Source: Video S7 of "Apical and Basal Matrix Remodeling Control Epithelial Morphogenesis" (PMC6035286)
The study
The authors examine how Drosophila wings, legs and halteres change shape in the first hours after puparium formation (APF), using live and fixed imaging, and test the roles of the extracellular matrix and of Myosin-II contractility.

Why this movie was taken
Rho-kinase (Rok) activates Myosin-II by phosphorylating its regulatory light chain, so Rok was inhibited to test its role in the wing. Two wing discs cultured ex vivo are shown: control (top) and treated with the Rok inhibitor Y-27632, 2.5 mM in the methods (bottom). Both are sqhAX3; sqh-GFP: the GFP-tagged Myosin-II regulatory light chain (grey) replaces the endogenous protein. Filming starts at 4 h 30 min APF, after release of the overlying peripodial membrane. Confocal stacks were taken about every 5 min at room temperature; the clock runs from 00:00 to 00:45, read as h:min. Scale bar 50 µm. The paper measures wing length along the proximal-distal axis and width along the anterior-posterior axis.

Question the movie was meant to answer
Does blocking Rok affect the shape of the wing over this period, in length, width or outline, compared with the control?

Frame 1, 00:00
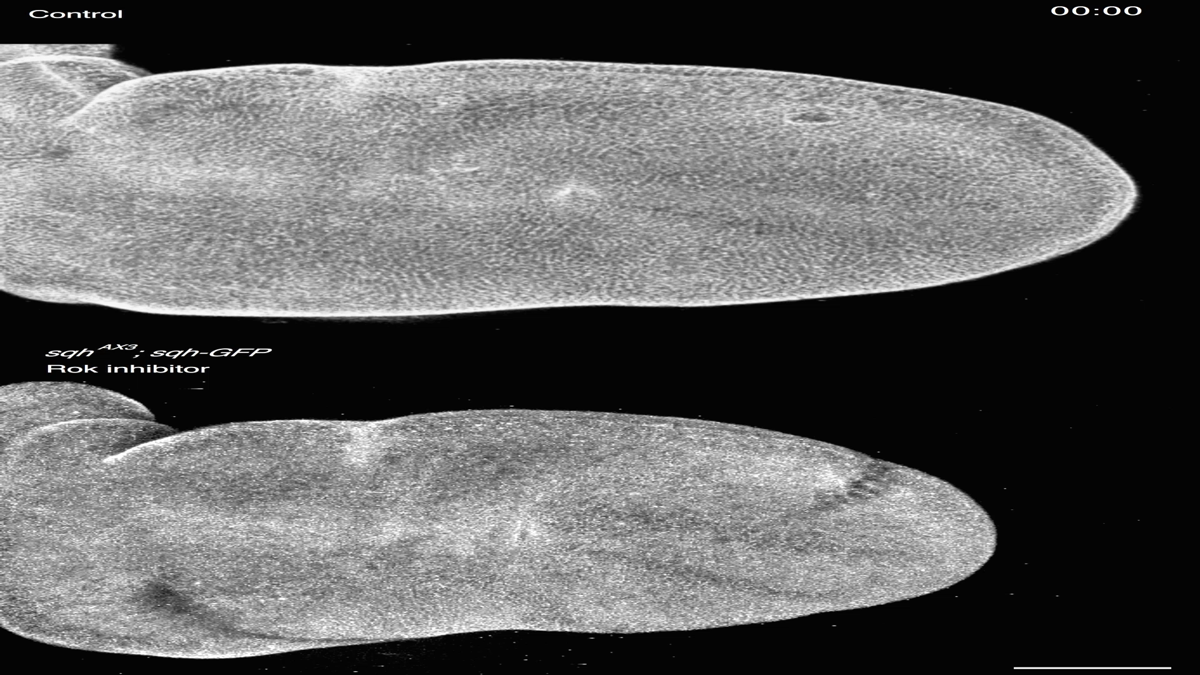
Each disc is an everting wing: a folded epithelial sheet whose dorsal and ventral layers are coming to lie back to back, with apical surfaces outward and basal surfaces and matrix inside. In other work, wings at this stage lengthen proximal-distally and narrow across the anterior-posterior axis as cells rearrange and change shape. Rok normally phosphorylates Sqh, letting Myosin-II assemble into filaments that pull on actin at apical junctions. The experiment asks whether that pull drives or maintains the wing's shape, or whether other forces, such as release from matrix, are sufficient.

In the control, Sqh-GFP marks a fine, regular mesh, consistent with Myosin-II at cell junctions, and a bright, smooth rim where the epithelium curves at the wing edge. Some of that rim brightness may come from viewing the sheet edge-on. In the treated wing, Sqh-GFP is granular, cell outlines are hard to follow and the rim is weaker, suggesting that the inhibitor has already dispersed junctional Myosin-II.

Both wings are already elongated tongues joined to folded proximal tissue. The treated blade is shorter and blunter at the tip, but with one disc each, this could reflect earlier drug action or starting variation. Change from each wing's own baseline is the fairer test.

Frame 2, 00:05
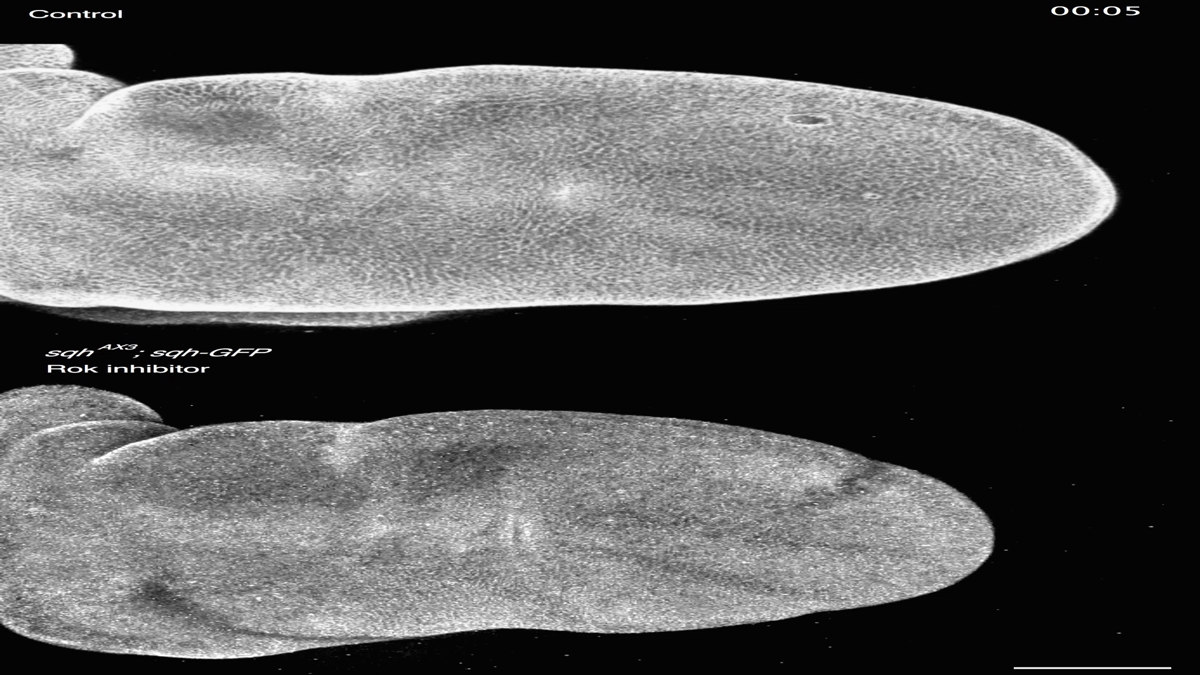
The control epithelium starts to contract in the plane of view at its distal end, while the Rok-inhibited wing almost holds its outline. The control tip draws back about 6 µm, but the mid-blade bright spot and the pit near the tip move 1-2 µm at most. The distal edge has therefore shortened or curved out of the plane; drift would have carried the whole wing along. The blade also narrows, by about 3% at mid-blade and 5% near the pit. The hinge cleft moves proximally 7-8 µm, leaving hinge-to-tip length unchanged, but it lies where two folds overlap and the overlying proximal flap has receded, so it is a poor landmark.

Along one proximal margin, a fainter band of tissue shows beyond the bright Sqh-GFP rim, probably the opposite layer or underlying tissue. Contractile Myosin-II may be drawing the sheet in, but slight rolling would also expose that band and narrow the outline. One oval of proximal blade loses its junctional mesh, probably because it has bulged out of the imaged depth.

In the treated wing the tip moves only 1 µm, yet its surface pattern shifts proximally 2-4 µm, Sqh-GFP dims slightly and one blade patch darkens. Settling, tilt or a depth change could do this. Five minutes is too short to say that Rok inhibition blocks narrowing.

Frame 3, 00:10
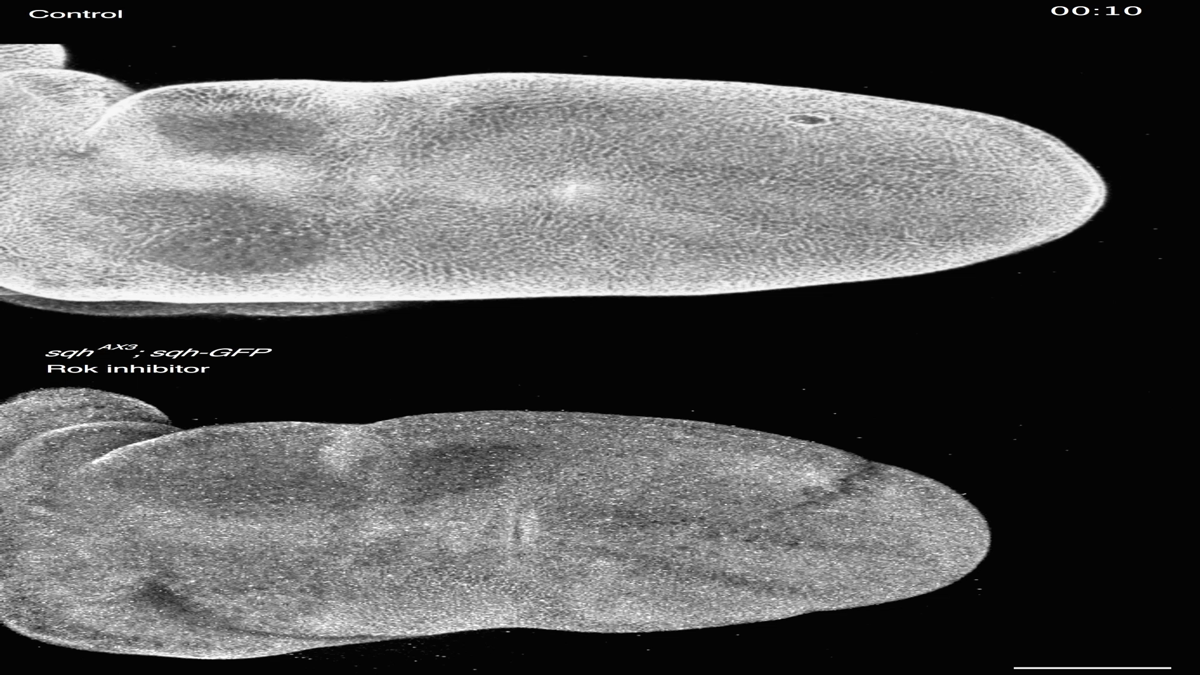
The control wing is contracting in both axes in the plane of view, while the Rok-inhibited wing nearly keeps its shape. Both long edges of the control blade move inward, narrowing its middle by roughly 7%. The proximal surface moves distally by about 6 µm, the mid-blade by 2-3 µm and the pit by less than 1 µm, while the tip retracts 3-4 µm. The imaged surface therefore shortens along its whole length, and the outline from hinge cleft to tip shortens by about 2%; this is not narrowing coupled to lengthening. Myosin-II tension across the apical network could draw the sheet in, perhaps making it thicker or more domed. Tilt could still contribute, but the fainter marginal band does not widen, which weakens rolling as the main cause.

A second oval area in the control's proximal blade loses its Sqh-GFP mesh and shows scattered puncta, beside the one already faded. The epithelium there has probably bulged out of the imaged depth, exposing regions below the apical junctions, so this need not mean Myosin-II loss.

In the treated wing, Sqh-GFP remains granular and dims a little more, width is essentially unchanged and the tip retracts only about 1 µm. The difference fits Rok-dependent contraction, but comes from one wing each.

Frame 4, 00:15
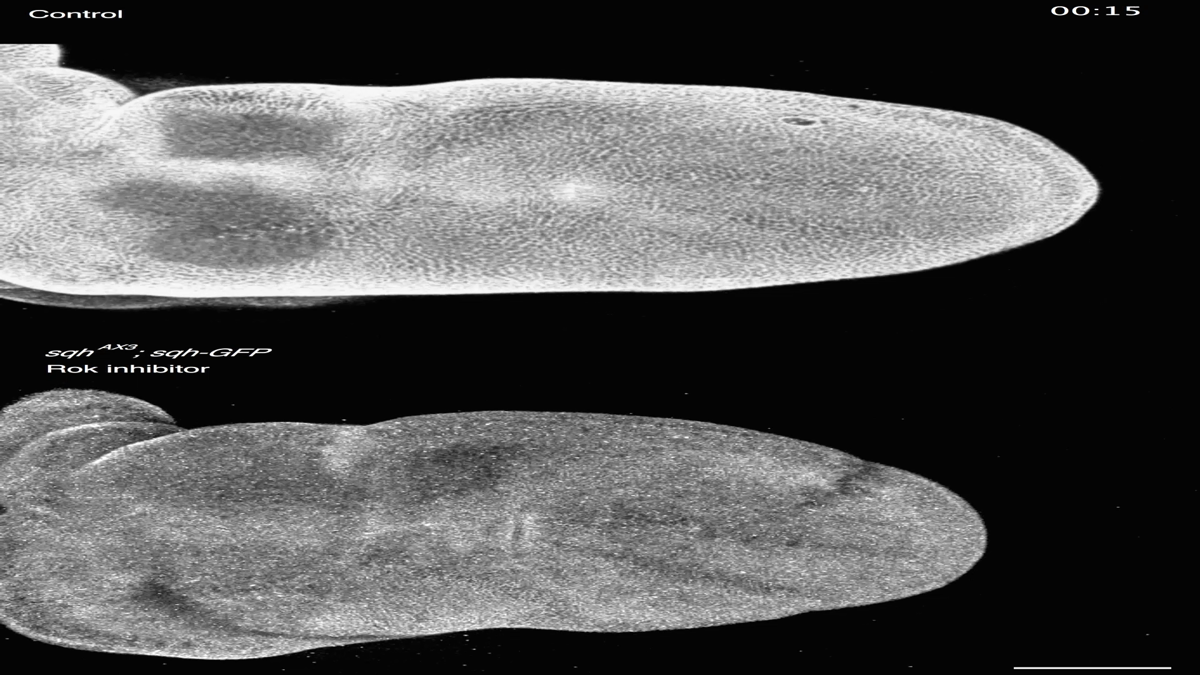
The control wing keeps narrowing while its surface shortens from both ends. Its mid-blade loses roughly another 4-5% of its width as both edges move inward, and the distal end tapers to a sharper point. The proximal surface moves distally by 1-4 µm, the mid-blade bright spot stays put and the distal surface moves proximally by 2-4 µm. The epithelium is therefore deforming toward its middle rather than drifting. The outline hides much of this: the tip retracts about 2 µm, and hinge-to-tip length falls by only about 0.5%, measured from a cleft that is a fold overlap and an imperfect landmark.

The pit near the tip flattens across the anterior-posterior axis and moves proximally 2-3 µm. Myosin-II contraction, doming or surface curling could all bring these features together in projection. The marginal band shrinks slightly, so exposure of more underlying tissue does not accompany the narrowing. The two mesh-poor ovals gain clearer borders, as expected if more of the proximal surface lies beyond the imaged depth.

The Rok-inhibited wing keeps its width and blunt outline, with only about 1 µm of tip retraction and little surface movement. This fits a need for Rok-dependent tension, probably through Myosin-II, though with one wing per condition.

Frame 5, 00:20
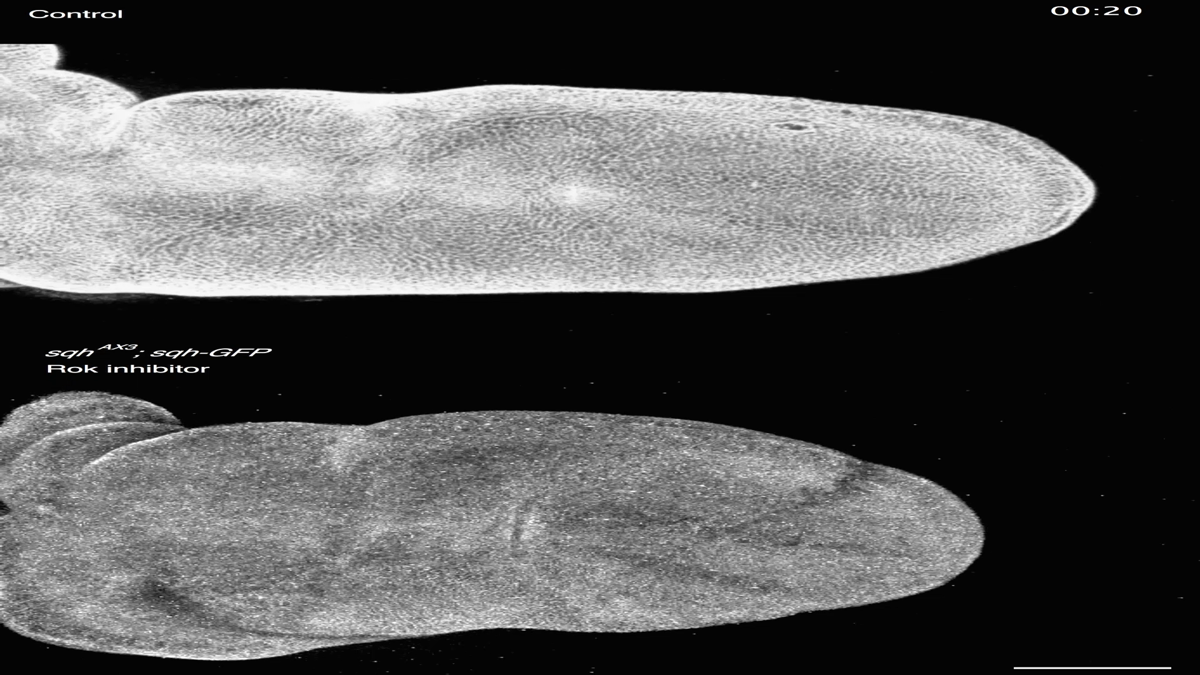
The control wing is still contracting in both axes. Its mid-blade loses about 3% of its width, mostly from one long edge, and the proximal blade roughly 6%. The tip draws back 1-2 µm while the hinge cleft shifts slightly distally, so the outline shortens by nearly 1%. Its surface shortens more: proximal tissue moves distally by 3-4 µm and distal tissue proximally by 3-4 µm, meeting around a nearly still mid-blade. This is not the lengthening expected if cell rearrangement alone converted width into length. The fainter marginal band has almost gone, so the narrowing does not come with more exposure of the opposite layer. A short Sqh-GFP line now runs just inside one side of the distal edge, as the margin epithelium turns or becomes resolved.

Both proximal ovals regain a continuous Sqh-GFP mesh, supporting the view that Myosin-II was never lost there. A darkened patch in the treated blade recovers in the same interval, so both stacks were probably reset to include the top of the tissue; the ovals' borders are weak evidence for growing bulges.

The Rok-inhibited wing keeps its width and blunt tip, with granular Sqh-GFP. Its surface hardly moves and only its mid-blade groove sharpens, so the difference between the wings persists.

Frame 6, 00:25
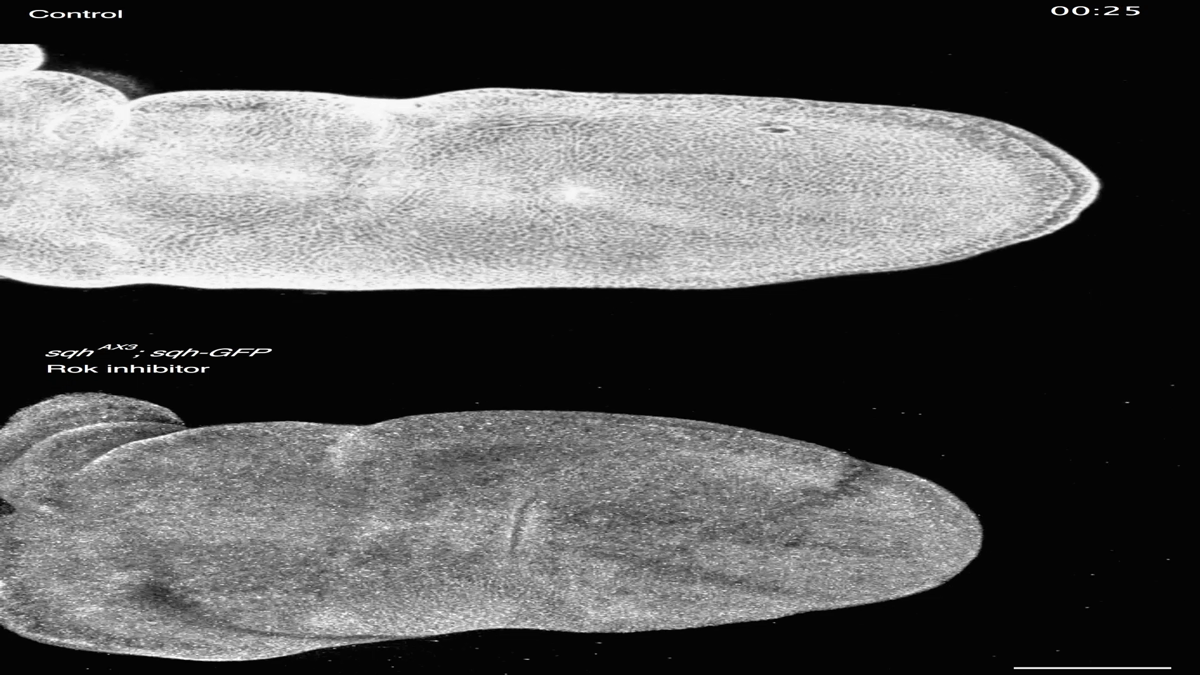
The control outline now lengthens by nearly 2% while its middle narrows another 4-5%, but the visible surface is still shortening. The tip advances 1-2 µm and the hinge cleft moves proximally about 4 µm. In contrast, proximal surface tissue moves distally by 1-2 µm, the pit proximally by about 5 µm and the tissue beyond it by 6-7 µm. The apparent lengthening therefore does not yet show convergent extension; it depends on a shifting fold at one end and on the margin at the other.

At that margin, a second Sqh-GFP line now parallels the whole sharper distal edge. Because the surface inside it recedes while the tip advances, the edge epithelium is probably rolling or tilting so that more of the margin faces the viewer. Sqh-GFP brightens by roughly a tenth across the blade, which could reflect Myosin-II concentrating as the sheet contracts, or a change in depth or angle. Proximally, both edges become more indented, suggesting that hinge tissue is folding or constricting.

The Rok-inhibited wing keeps its width, length and blunt tip. Its mid-blade groove lengthens and sharpens, so the epithelium can still crease locally without reshaping the blade.

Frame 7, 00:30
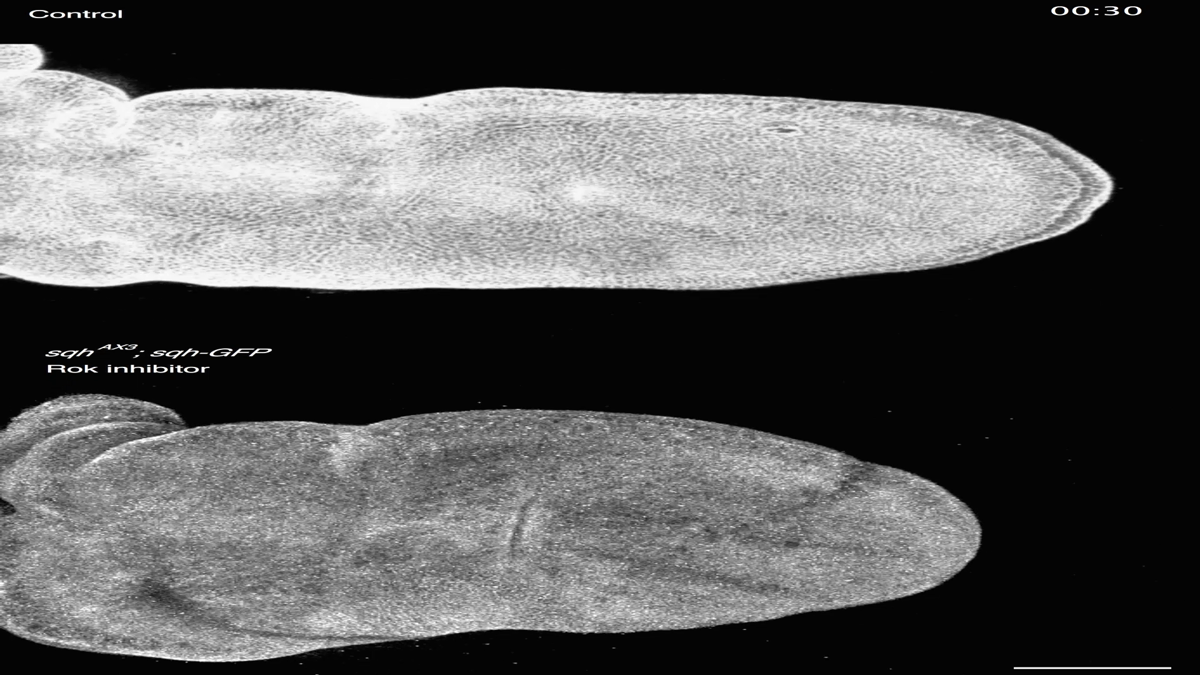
The control wing stops contracting and starts moving distally: its tip advances about 4 µm while the hinge cleft stays put, extending the outline by about 1%, and mid-blade width is unchanged. Most of this is not stretching of the blade. Proximal tissue just beyond the cleft moves distally about 2 µm, and the mid-blade bright spot and the pit both move 2-3 µm, so the blade slides outward almost as a unit, past a cleft that is only a fold overlap. Tissue may be unfolding from the hinge, or the whole wing may be shifting. The surface between proximal blade and pit lengthens by well under 1%.

The rest of the tip's advance arises beyond the pit, where the two Sqh-GFP lines at the distal margin separate by 1-2 µm. Margin epithelium is therefore probably uncurling, flattening or tilting into view, though cells there could also be elongating; individual cells cannot be followed to decide.

The Rok-inhibited wing keeps its length, width and blunt tip, its surface moves less than 1 µm and Sqh-GFP remains granular. The contrast now includes distal advance of the blade, consistent with, but not proof of, Rok-dependent tension supporting it.

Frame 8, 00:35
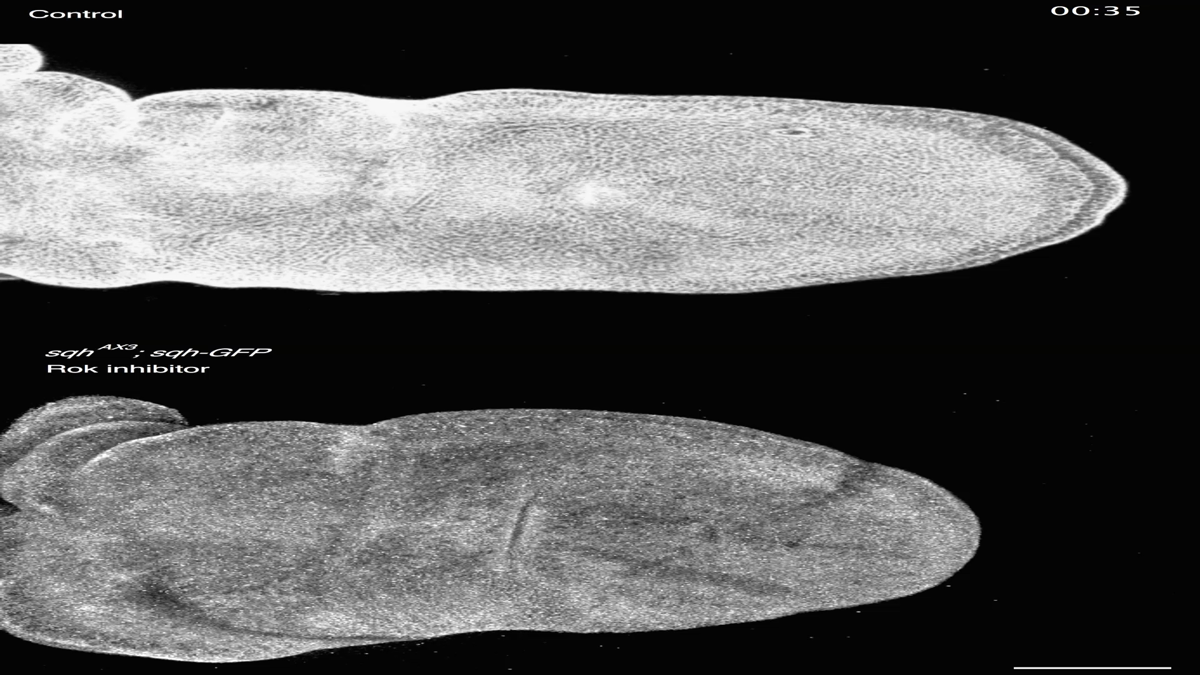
The control blade keeps moving distally, with a small real extension. Its tip advances 4-5 µm while the hinge cleft moves distally by less than 1 µm, lengthening the outline by about 1%. Tissue just beyond the cleft moves about 2 µm, and the mid-blade bright spot and the pit both move 2-3 µm. The middle of the blade is therefore carried along nearly as one piece; only slight stretching, about 1 µm, lies proximal to mid-blade, and a further 1-2 µm lies beyond the pit. Width is nearly constant, with a hint of widening near the pit, so the wing is no longer converging.

The inner Sqh-GFP line at the margin advances almost as far as the tip, and the gap between them barely widens. Uncurling of the outermost edge is therefore a small part of this advance, although more cell mesh now shows inside it. The extra length could come from cells elongating or from a domed sheet flattening; cell rearrangement is not resolved.

The Rok-inhibited wing keeps its blunt outline, length and width while its mid-blade groove grows longer and narrower, so the difference in distal advance persists.

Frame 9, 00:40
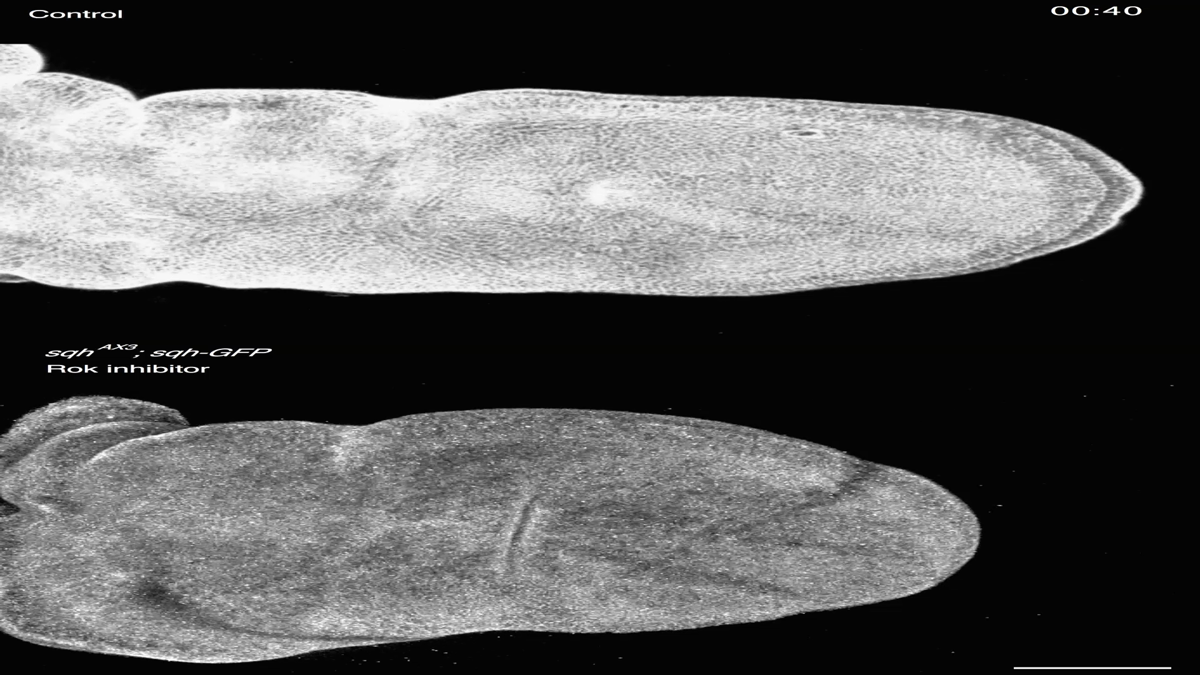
The control blade keeps moving distally and extends slightly: its tip advances about 5 µm, but the hinge cleft also moves distally by roughly 2 µm, so the outline lengthens by only about 1%. Tissue near the cleft moves 2-3 µm, while the mid-blade bright spot and the pit both move about 4 µm. The epithelium therefore stretches a little between hinge and mid-blade, is carried along without stretching from bright spot to pit, and gains another 1 µm or so beyond the pit. Width rises by about 1%, most clearly toward the distal blade, so the wing is enlarging slightly in both axes rather than trading width for length.

The two Sqh-GFP lines at the margin advance nearly together, which argues against uncurling of the outermost edge as the main source of tip advance. Cell elongation, relaxation of the contracted sheet, or flattening of a dome remain likely causes.

The Rok-inhibited wing keeps its length, width and blunt tip, with Sqh-GFP still granular. Its mid-blade groove keeps lengthening, with bright flanks, so the sheet is probably buckling there. With Rok inhibited, this tissue still bends, but does not extend.

